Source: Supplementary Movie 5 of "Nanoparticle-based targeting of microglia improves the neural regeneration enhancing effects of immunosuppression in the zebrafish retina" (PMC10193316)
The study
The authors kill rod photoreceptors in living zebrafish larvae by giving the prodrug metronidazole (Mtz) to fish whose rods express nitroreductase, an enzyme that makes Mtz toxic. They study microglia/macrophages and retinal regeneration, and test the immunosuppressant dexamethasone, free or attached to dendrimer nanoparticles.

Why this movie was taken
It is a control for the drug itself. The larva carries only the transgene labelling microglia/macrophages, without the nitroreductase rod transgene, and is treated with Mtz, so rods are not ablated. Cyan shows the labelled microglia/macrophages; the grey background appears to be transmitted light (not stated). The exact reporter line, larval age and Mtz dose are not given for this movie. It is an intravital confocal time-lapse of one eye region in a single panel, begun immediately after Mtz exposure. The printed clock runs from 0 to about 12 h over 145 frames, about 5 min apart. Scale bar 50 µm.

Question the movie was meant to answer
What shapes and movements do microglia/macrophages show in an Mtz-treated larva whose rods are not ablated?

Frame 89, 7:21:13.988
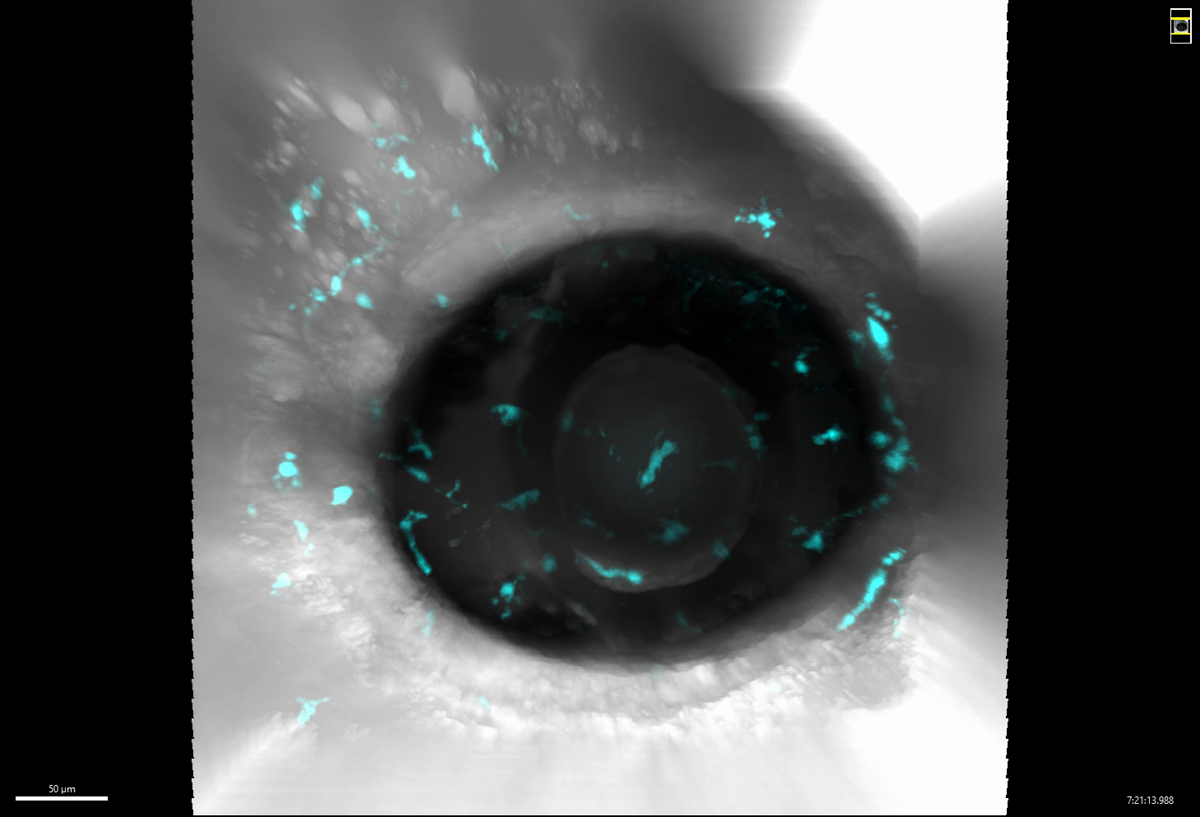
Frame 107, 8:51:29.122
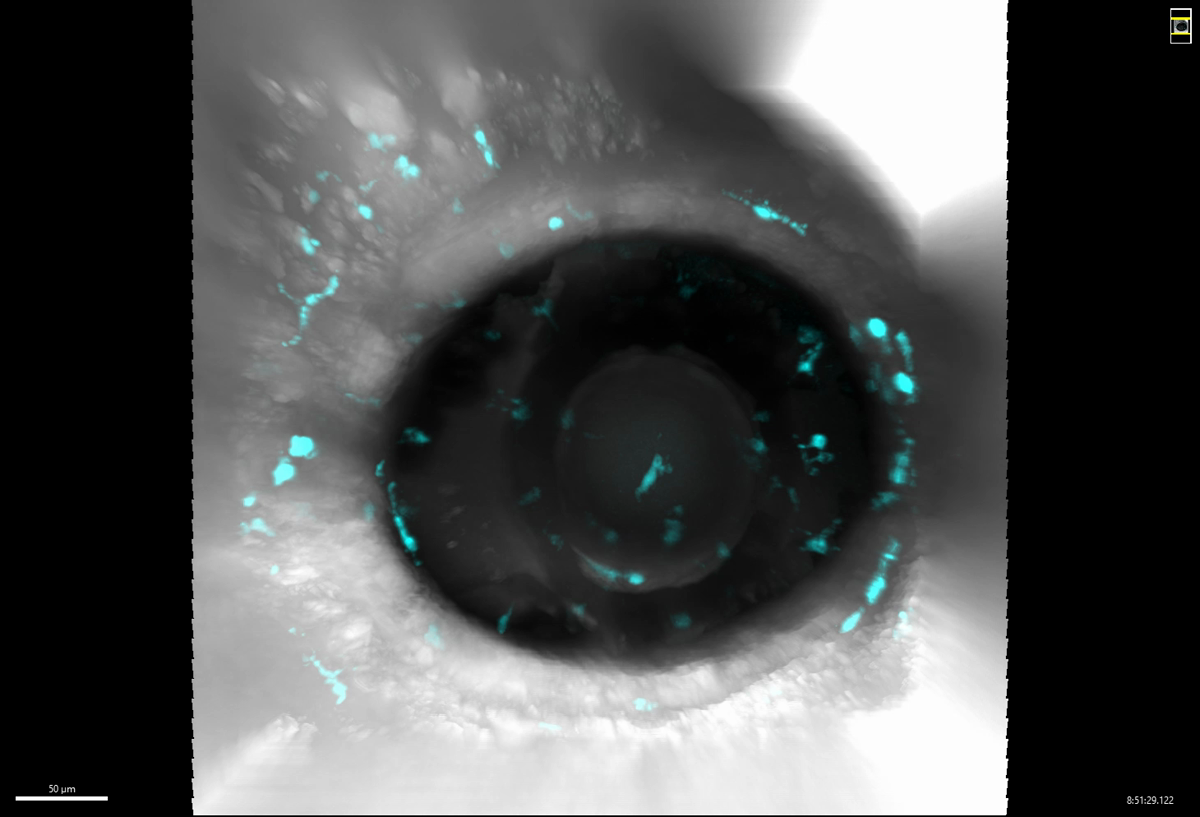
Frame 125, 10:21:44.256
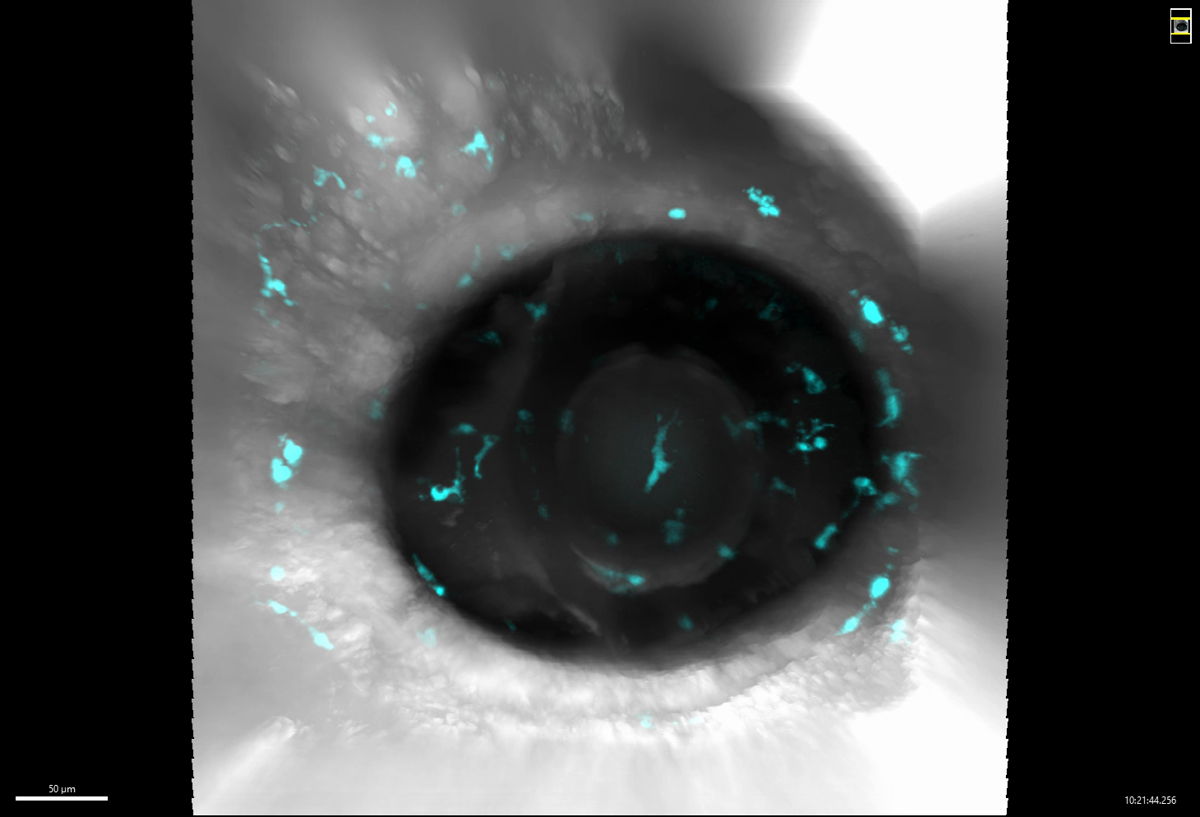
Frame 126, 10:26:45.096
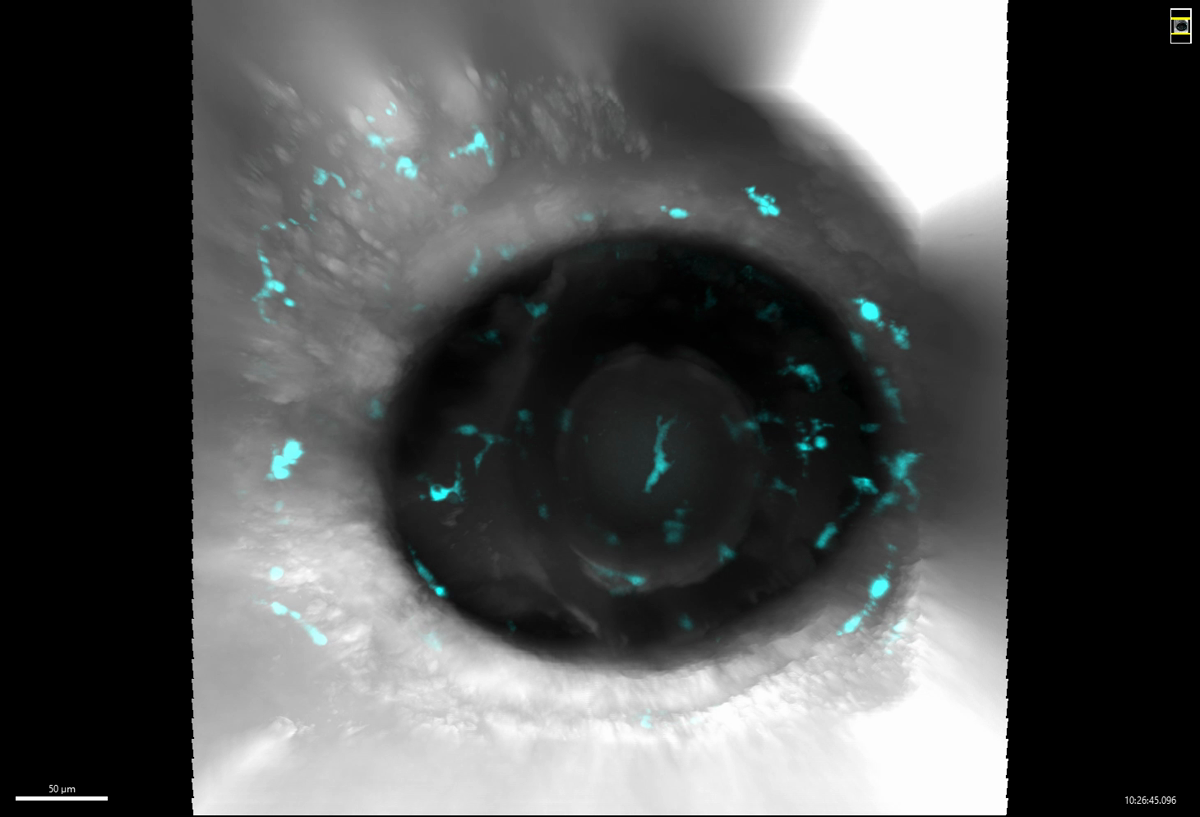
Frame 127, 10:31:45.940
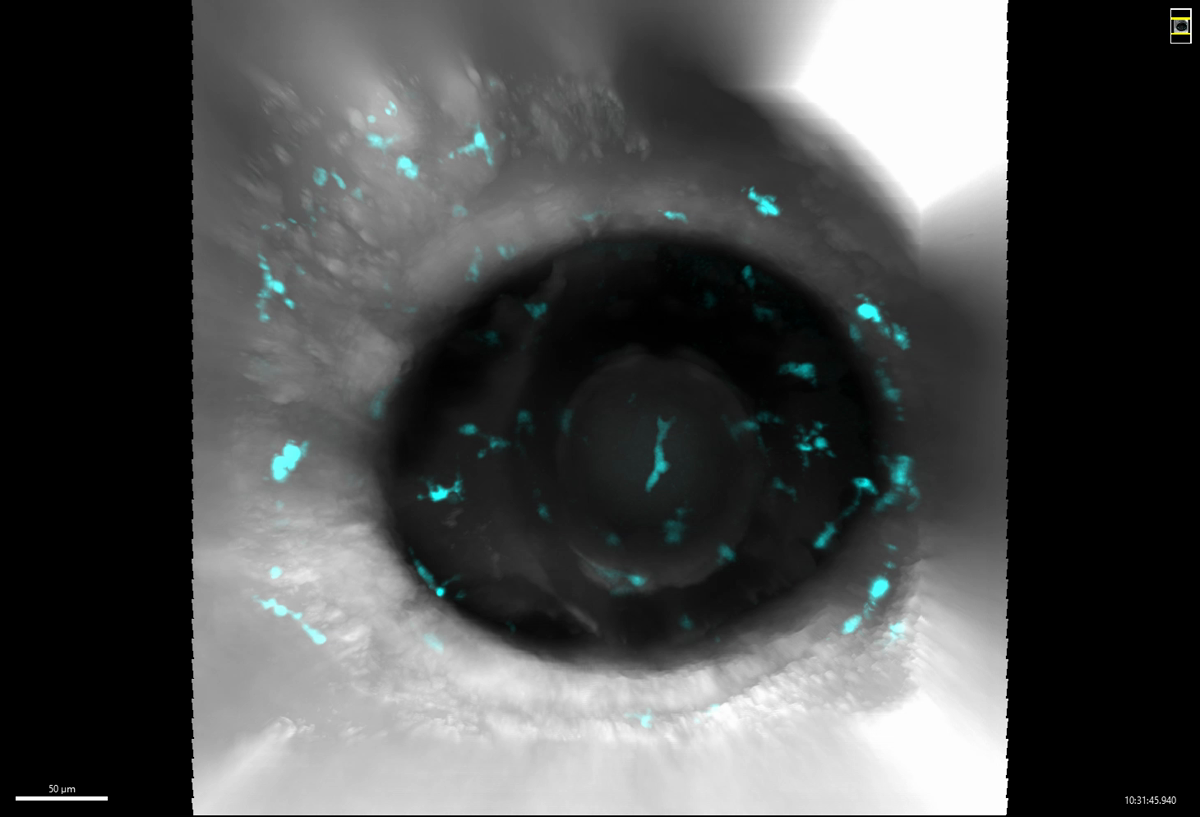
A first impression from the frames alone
A rim macrophage appears to make a round trip and return to its starting place. The notes describe two separate dashes here, but together they look like one excursion. A compact cell sits on the rim at 7:51 and lies roughly 25 µm away along the rim at 8:11. By 8:51 it is roughly 60-65 µm away. It then comes back and by 9:36 lies almost exactly where it started, staying there for over an hour. A different compact cell passed through nearly the same place at about 3:25. Random crawling would rarely end so precisely at the start, so this place may be a preferred stop, such as a vessel branch, an adhesion site or a neighbour's territory. That the cell is the same throughout is inferred.

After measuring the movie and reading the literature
One eye-margin macrophage returns to where it appeared
In one fish larva, one rounded immune cell at the rim of the eye suddenly came into view, moved about 65 micrometres along the rim, came back to within a few micrometres of where it had appeared, stayed about an hour and a half and then dimmed, close to where another cell had vanished hours earlier.

Macrophages outside the retina crawl along the eye margin in this control larva. The first reader proposed that one made a round trip and came back to its starting place. For that one cell, the full-rate frames bear this out. Whether the place is a preferred stop is untested: that needs depth data, a vessel marker and many cells, and this movie is a projection with two visits.

At frame 94 the site is empty; at frame 95 a bright, two-lobed cell is there. It moves left along the rim, is about 24 µm away at frame 99, and spends frames 104-110 some 58-64 µm away. At frame 111 it is a strand pointing back, and by frame 115 it lies 1.5 µm from where it first appeared. It stays for about 95 min. The unrolled rim plot shows the same path. Drift is about 1 px in this period and no frames are duplicated. One object is present in every frame, so this is very probably one cell.

Two details change the meaning. The 'start' is not a resting place: the cell comes into view there within five minutes. And the end is a fade: after frame 133 its signal falls more than tenfold and a faint blob drifts inward. An earlier cell stopped within about 5 µm in frames 40-43, shrank to a dot and was gone by frame 45. So 2 of 2 cells lost signal at this site and 1 of 2 appeared there. A change of depth would explain this, but it is inference. Against a fixed gateway, the dimmed cell brightened again about 15 µm away at frame 145, and transmitted light shows no structure there.

Returning is neither a rule nor unique. Of 32 automatically linked tracks with excursions of 25 µm or more, two returned within 5 µm, and two shorter excursions did so as well. A persistent-walk model made the return unlikely (about 1-2%), but the event was picked after the fact and the model was fitted to the same path. Chance on a confined lane remains the serious rival.

No other movie can test it (0 of 5): Movie 6 is too coarsely sampled and loops, and Movies 1-4 show other fields.

The paper uses this movie only to say that Mtz alone does not change reactivity, with stills and population averages. The nearest opened result is back-and-forth motion of cells on lines in culture (PMC8257581); the eye has a ring vessel that could serve as a lane (PMC4406013). What is left is one real example of macrophage back-and-forth movement in a living eye, cause unknown.

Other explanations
1. COINCIDENCE of confined crawling, picked because it looked neat. For: one event, post hoc; 2 of 32 long tracks returned, so return is not a rule; a lane restricts possible stops. Against: return to a few µm, long dwell, a second cell at the same place. About 40% as the full explanation.
2. SPECIAL STOP (adhesion site, vessel branch, neighbour's territory), the first reader's idea. For: two cells stopped there; the beaded neighbour near x = 760 sends processes toward the site at times. Against: no structure at the site in averaged transmitted light; no vessel label. About 15% as a true attractor.
3. ENTRY/EXIT in depth: about 35% as a contributor (see best explanation).
4. TWO DIFFERENT CELLS. For: 5 min sampling, steps up to about 23 µm, no single-cell label. Against: one object in every frame and a strand bridging positions at frame 111. About 7%.
5. DRIFT, SPLICE OR DISPLAY ARTEFACT. Against: rim shift about 1 px, no duplicate frames. Under 2%.
6. SELF-LAID TRACK (cells re-using their own footprints, PMC8257581). Fits one turn and return; untested. About 10%.
7. PASSAGE INTO THE RETINA here. For: a faint cell with an outward process appears inside the margin near (697,250) in frames 55-63, and processes reach toward the site in frames 132-145. Against: projection of many depths, ten frames separate loss and appearance, and PMC8651297 reports no entry across the ciliary margin. Under 5%.
Rivals overlap, so the figures do not sum to 100%.

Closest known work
Nearest opened: PMC8257581 (passages read). Single MDCK cells on 1D tracks move back and forth and reverse at the edge of the area already visited, through long-lived footprints. Same: out-and-back motion on a line. Differs: epithelial cells in vitro, repeated oscillation. Left as new: one example of an out-and-back trip by one macrophage at the larval eye margin, in vivo, mechanism unknown.
PMC4406013 (opened): a stereotyped superficial ring vessel joined by dorsal, nasal and ventral radial vessels. Same: an arc around the eye with junctions, a plausible lane. Differs: no macrophages tracked in the passages read; no vessel label in our movie.
PMC8651297 (opened): microglial precursors enter the optic cup along hyaloid vessels through the choroid fissure; periocular macrophages did not enter across the ciliary margin. Same: periocular macrophages imaged live. Differs: embryos of 24-54 hpf; no round trips in the passages read.
PMC13261116 (opened): macrophages at the larval zebrafish cornea, injured and uninjured. Same: eye-surface macrophages. Differs: cell counts after injury; no return-to-site analysis in the passages read.
PMC4521583 (not opened): lung monocytes patrolling in the steady state, general patrolling only.
Seven searches gave no paper describing this rim round trip.

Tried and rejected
- Drift, duplicated frames or splice: rejected. The first phase-correlation run locked on the fixed image frame and is not used; checks failed.
- Unrolled angle-time plot: shows the path at about 83 to 105 to 83 degrees, and the earlier visitor at 83-88 degrees.
- Return as a general habit: not supported, 2 of 32 long tracks.
- Return as unique to this cell: also not supported; one other long track and two shorter excursions returned within 3 µm.
- Clustering of track starts and ends: uninformative, dominated by crowding and broken links. A further track start at frame 17, (695,197), lies about 12 µm away on the upper lane and was not counted as a visit.
- Persistent-walk null: small P but post hoc, fixed end time; not treated as a test. An excursion of 100 px is itself ordinary in that model (63% of walks).
- Visible structure at the stop in transmitted light: none seen.
- Replication in other movies: not possible.

